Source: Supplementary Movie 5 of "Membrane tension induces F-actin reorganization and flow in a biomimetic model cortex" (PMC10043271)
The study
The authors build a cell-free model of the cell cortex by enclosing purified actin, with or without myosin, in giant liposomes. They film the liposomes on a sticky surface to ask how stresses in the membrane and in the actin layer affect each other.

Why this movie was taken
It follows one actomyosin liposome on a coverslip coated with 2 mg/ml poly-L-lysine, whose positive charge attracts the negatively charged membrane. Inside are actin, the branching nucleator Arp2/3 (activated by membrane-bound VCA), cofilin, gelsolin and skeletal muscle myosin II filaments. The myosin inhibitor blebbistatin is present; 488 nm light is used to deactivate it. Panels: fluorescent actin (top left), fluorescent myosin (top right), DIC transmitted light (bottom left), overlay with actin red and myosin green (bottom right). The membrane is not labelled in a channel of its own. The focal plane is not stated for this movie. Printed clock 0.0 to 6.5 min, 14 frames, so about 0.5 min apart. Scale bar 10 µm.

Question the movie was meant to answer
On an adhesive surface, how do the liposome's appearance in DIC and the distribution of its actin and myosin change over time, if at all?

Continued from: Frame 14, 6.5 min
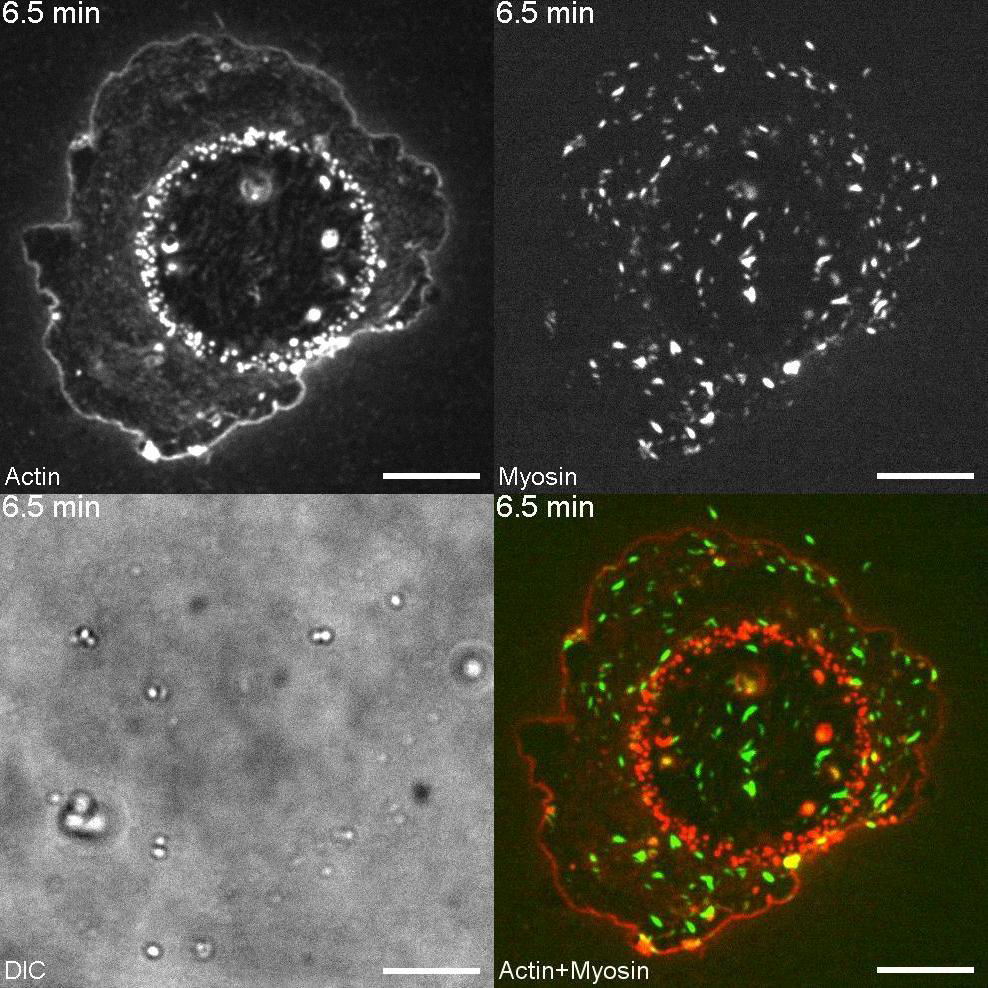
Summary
In this model cortex, membrane-bound VCA activates Arp2/3 to build actin against the lipid, cofilin and gelsolin shorten filaments, and myosin can pull once blebbistatin is inactivated. Poly-L-lysine adhesion loads the membrane.

At 0.0 min a continuous actin rim and scattered myosin clusters line the liposome. Round, actin-rimmed pockets, probably trapped fluid, multiply by 1.0 min, and most vanish by 2.0 min. Compact actin deposits then mark several of their sites. Actin puncta, first clear at 1.5 min, crowd into a band just inside the contact edge by 3.0 min while the mesh dims. The contact radius stays near 12.8 µm throughout.

Between 3.0 and 3.5 min the liposome ruptures, and the dome opens into a lobed sheet. If it hinged outward, its actin now faces the solution, so membrane, not direct actin binding, probably holds it to the glass. The sheet's margin brightens by 4.0 min; the cortex then stays in place and slowly dims until 6.5 min.

The three myosin clusters outside the sheet were on the glass before rupture.

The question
The movie answers clearly what changes, but only partly why. In DIC, the dark edge thins by 2.0 min without fading, thickens slightly by 3.0 min and is gone at 3.5 min, leaving only small refractile bodies. The lumen therefore probably stayed largely unmixed until rupture. Actin shifts from a continuous shell (0.0 min) to one with a peripheral puncta band and large deposits (2.0 to 3.0 min), then abruptly covers about two and a half times the area (3.5 min), with a bright margin by 4.0 min. Myosin clusters in the contact barely move; those from the dome and rim scatter over the sheet without gathering.

Adhesion-driven rupture fits best. The pore opening fell between frames, and without a myosin-free comparison a myosin contribution cannot be excluded.

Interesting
First, large actin deposits form mostly where blisters collapse. Of the four present before rupture, three lie on former pockets and the fourth about 2 µm from one; a fifth appears at the largest blister's site at rupture. Linings may crumple, or emptied sites may favour actin assembly. I am fairly confident of the link, but not of its cause. A membrane dye and faster imaging of single blisters would test it.

Second, actin puncta form before rupture, mostly without myosin, in a narrow band inside a contact edge that is not advancing, while the mesh loses signal. They may be actin-lined membrane folds or local Arp2/3 assemblies. The pattern is certain, its nature is not. A membrane dye, labelled Arp2/3 and omission of VCA would separate these.

Third, actin brightens along the sheet's margin within half a minute of rupture while the mesh behind it dims. In a second liposome from the study, the sheet's actin ends up in a much stronger margin line lined with myosin, which favours collection at the edge. The free membrane edge may also curl. I am confident of the brightening, which bleaching cannot produce, but not of its cause. A membrane dye would reveal curling; photobleaching the margin and adding differently labelled monomer after rupture would test filament movement and growth.

